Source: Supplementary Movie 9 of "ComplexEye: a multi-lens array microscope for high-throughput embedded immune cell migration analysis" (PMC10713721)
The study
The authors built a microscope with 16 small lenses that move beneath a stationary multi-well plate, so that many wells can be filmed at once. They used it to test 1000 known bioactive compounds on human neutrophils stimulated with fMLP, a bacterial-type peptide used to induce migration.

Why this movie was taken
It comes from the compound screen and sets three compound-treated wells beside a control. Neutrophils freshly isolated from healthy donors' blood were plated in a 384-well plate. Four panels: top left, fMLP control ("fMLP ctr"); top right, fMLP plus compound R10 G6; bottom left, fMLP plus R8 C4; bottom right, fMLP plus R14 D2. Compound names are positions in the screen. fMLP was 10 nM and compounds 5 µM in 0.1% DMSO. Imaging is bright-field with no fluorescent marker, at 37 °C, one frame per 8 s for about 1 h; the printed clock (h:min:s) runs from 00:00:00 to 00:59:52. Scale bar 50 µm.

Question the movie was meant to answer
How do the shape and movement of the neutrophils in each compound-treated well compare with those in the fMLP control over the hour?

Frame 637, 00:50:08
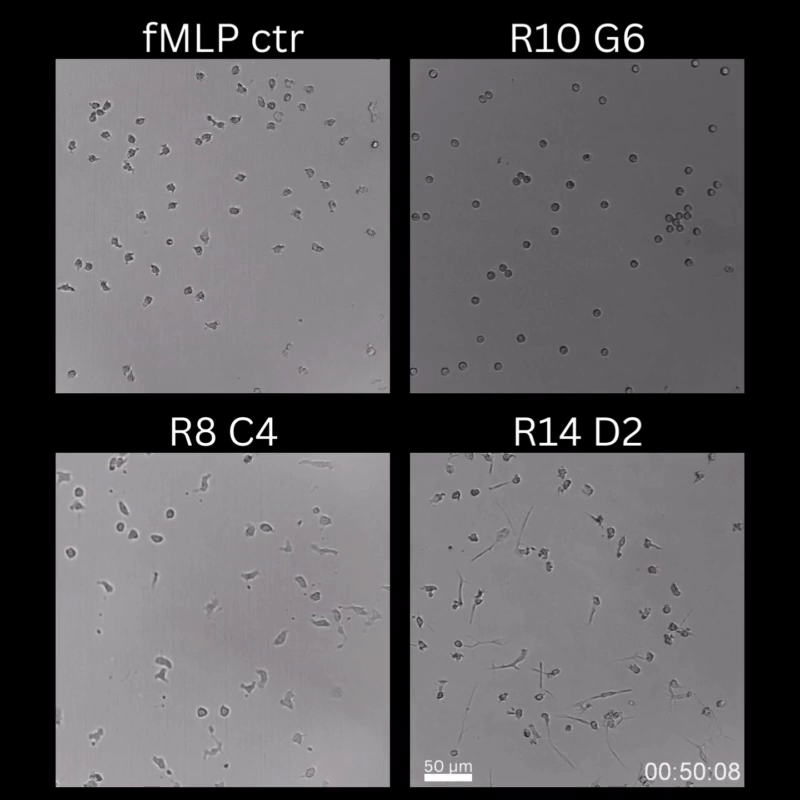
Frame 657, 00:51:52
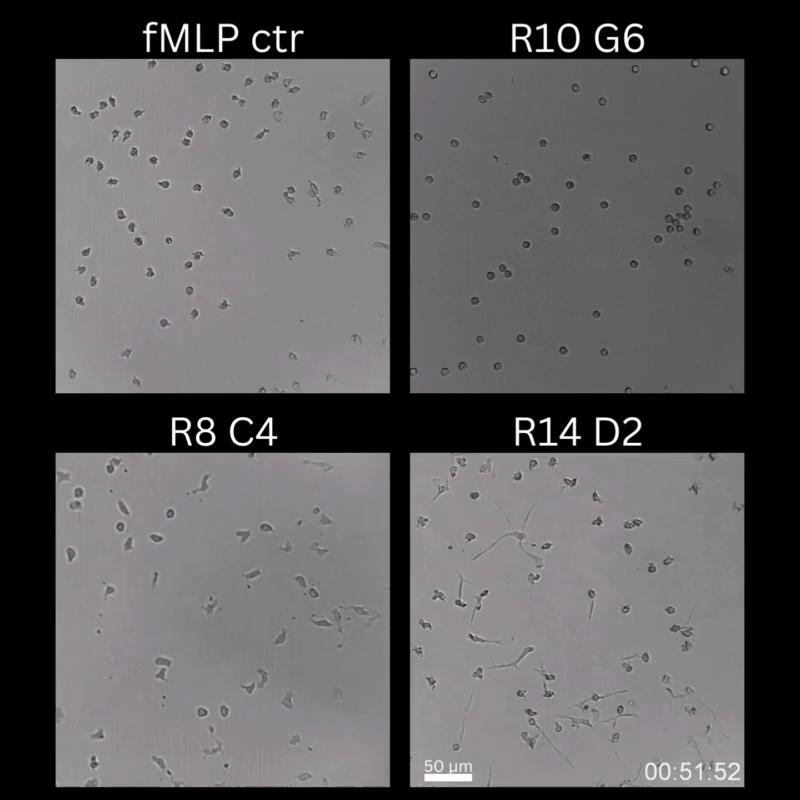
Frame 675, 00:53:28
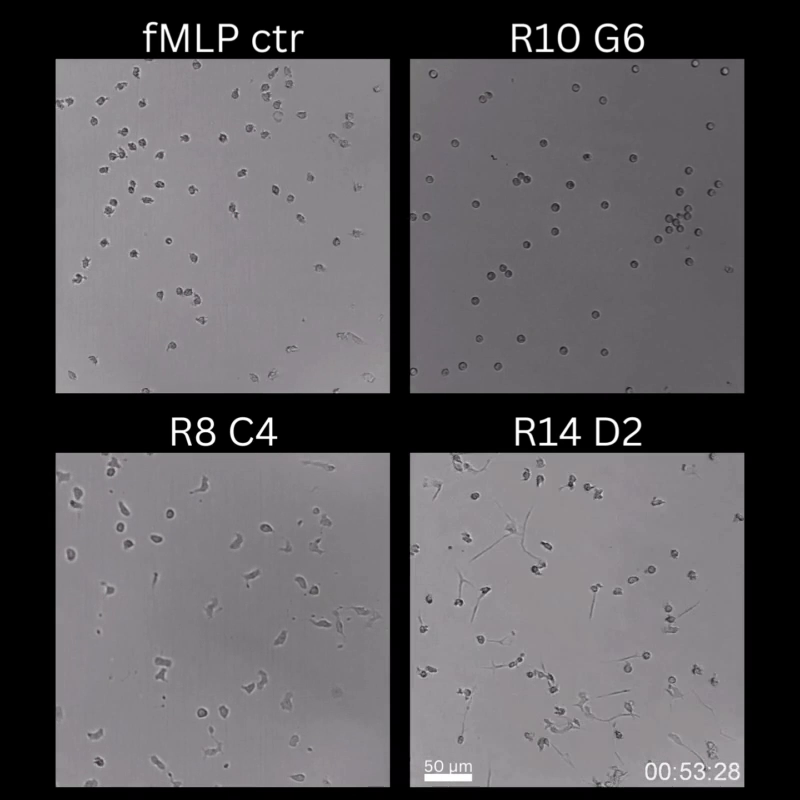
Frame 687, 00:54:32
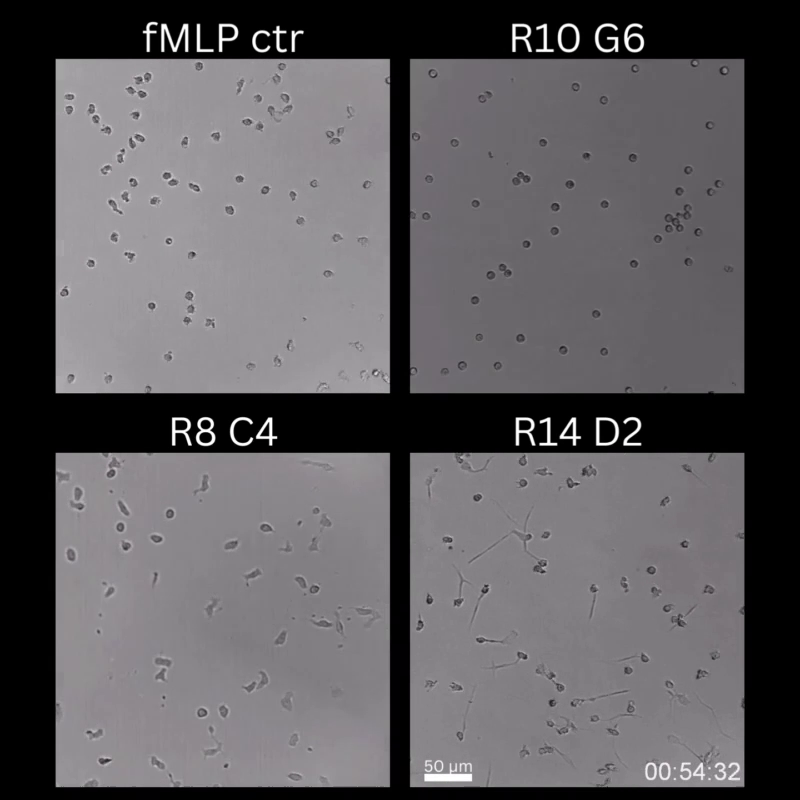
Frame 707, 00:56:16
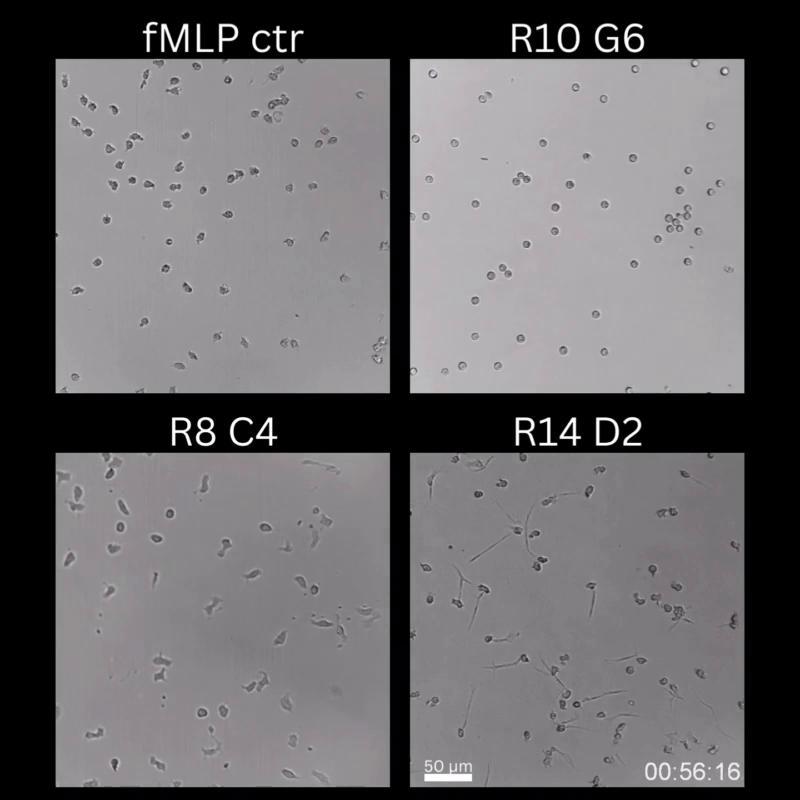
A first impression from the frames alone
Sudden single-cell loss of crisp outline begins only after about 45 min and then recurs every few minutes. The notes place changes at about 45:30, 47:50, 51-52, 53:10 and 57:40 and none before. The close-ups agree: the affected right-edge and upper cells look normal until then, and neighbours stay sharp. If four or five independent events were equally likely at any minute of the filmed period, all falling in the last quarter would be improbable, so the risk probably rises with time. This is a post hoc argument on few events. Cumulative compound toxicity, light dose or lytic neutrophil death could explain it. Affected cells are spread across the well, so local spread between neighbours is not obvious.

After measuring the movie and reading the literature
Six drug-stopped neutrophils collapse after 45 minutes
In one drug-treated well, six of roughly 45 round, motionless neutrophils abruptly and permanently lost their crisp outline one by one between 45 and 58 minutes, as if they had burst, but whether the drug caused this is untested.

Three tests that the causal claim needs could not be run: a membrane-impermeant dye, a DMSO-only or replicate well, and a control count with a detector that works. The claim is therefore limited to one field of one well.

What is seen: neutrophils given fMLP plus a compound stay round and nearly still. Six of about 45 then lose their dark rim and halo, one at a time: a right-edge cell at about 45:30, an upper cell at 48:00, one of the upper-left pair and one of the largest cluster at about 52 min, and two lower-left cells at 53:15 and 57:40. Each changes within one to a few sampled frames, without visible swelling, and leaves a pale granular or small dark remnant. Neighbours do not change. Strips of 42 tracked objects show no earlier case by eye. Under constant risk six such late events would be unlikely (p about 0.0005, post hoc). None of the six intervals contains a brightness flip, and five of six are visible in another encoding of the clip; the sixth lies under the scale bar.

What goes against it: the count is visual. Contrast fell clearly in one cell and modestly in four others. My step score gave a PBS track 0.53 and R1 F4 tracks 0.45-0.48, as low as the best event here at 0.49; correlation scoring recovered only one of six. I saw no clear collapse in the control strips, but absence there is not established.

Late lytic death fits best, as sudden loss of cytosol would remove refractive contrast, but rupture is inferred. The cause is open between the compound, light, handling and donor. The nearest paper opened, PMC6138659, shows rounded human neutrophils rupturing suddenly near two hours after PMA; only the setting and timing here are new.

The clip carries two labels: R10 G6 in Movie 9 and Fig. 5d, R10 G7 in Movie 8. Supplementary Table 1 assigns them PI3K/AKT and VCP, so the compound is uncertain and the copy is not a replicate.

The paper presents a migration and shape effect. Fig. 5, Supplementary Fig. 7, Supplementary Tables and the text read report no death; Fig. 4, Supplementary Fig. 6 and the source data were not opened. Neutrophil lysis is well known, so interest is modest: a warning that a migration hit may be partly toxic, to be checked by re-imaging G6, G7 and DMSO with an impermeant DNA dye.

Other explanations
(1) Leaving focus or detaching: about 8%; against, remnants stay put and sharp neighbours do not change. (2) Compression or autogain artefact: about 3%; against, 5 of 6 visible in another encoding, and 0 of 6 intervals contains a brightness flip. (3) Apoptosis: about 7%; would usually shrink and bleb over tens of minutes, not seen. (4) NETosis, a subtype of lytic death: about 10%; PMA NETosis ruptures at 116±4 min after chromatin swelling, later than here, though onset depends on stimulus and chromatin is not imaged. (5) For the cause: light dose, isolation damage, donor, DMSO or medium, together about 60%; a light-only cause is disfavoured if PBS truly lacks events, which is not established. (6) Small drifting rod-like dark particles in this well: visible early and late; under 5% as cause, not tested.

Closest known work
PMC6138659 (opened, relevant passages) is nearest: single human neutrophils round up, then the plasma membrane ruptures suddenly, at 116±4 min in PMA NETosis. Same: sudden single-cell rupture of round human neutrophils. Differs: stimulus, earlier here, chromatin swelling shown there and not assessable here. What is left as new is only the setting: six apparent ruptures among cells arrested by a migration-screen hit. PMC10713721 (source, opened): same recording, described as migration/shape effect. PMC6294780 (not opened, abstract in search): membrane rupture in pyroptotic macrophages. PMC12712933 (not opened, abstract): LPC 16:0 causes neutrophil LDH release. PMC5359624 and PMC4720905 (not opened, abstracts): VCP inhibition kills cancer cells. Searches returned no report of one-hour neutrophil lysis by either target class; that is a limited search of openly licensed papers.

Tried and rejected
Three automatic scores were tried and none separates the events from ordinary changes. Rms contrast: strong for 1 event, weak for four. Radial-profile step: right-edge cell 0.49, but PBS 0.53 and R1 F4 0.45-0.48; several objects in the studied well also scored low before 45 min (0.75 at 26.5, 0.76 at 11.6, 0.79 at 6.9 min), at positions in or near the cluster or border. Patch correlation: 1 of 6 events in top 12; the other candidates in strips look like crossings, track jumps or gradual shape change. These failures mean a null in controls does not count. PBS tracking was poor: 20 tracks (17 unique) of about 45 cells reach the end. One script gave no output (21), another a syntax error (36). Dropped after checking: brightness flips, defocus, near-identical decoded frames (end frames 723-739 change little in the control panel), neighbour spread.

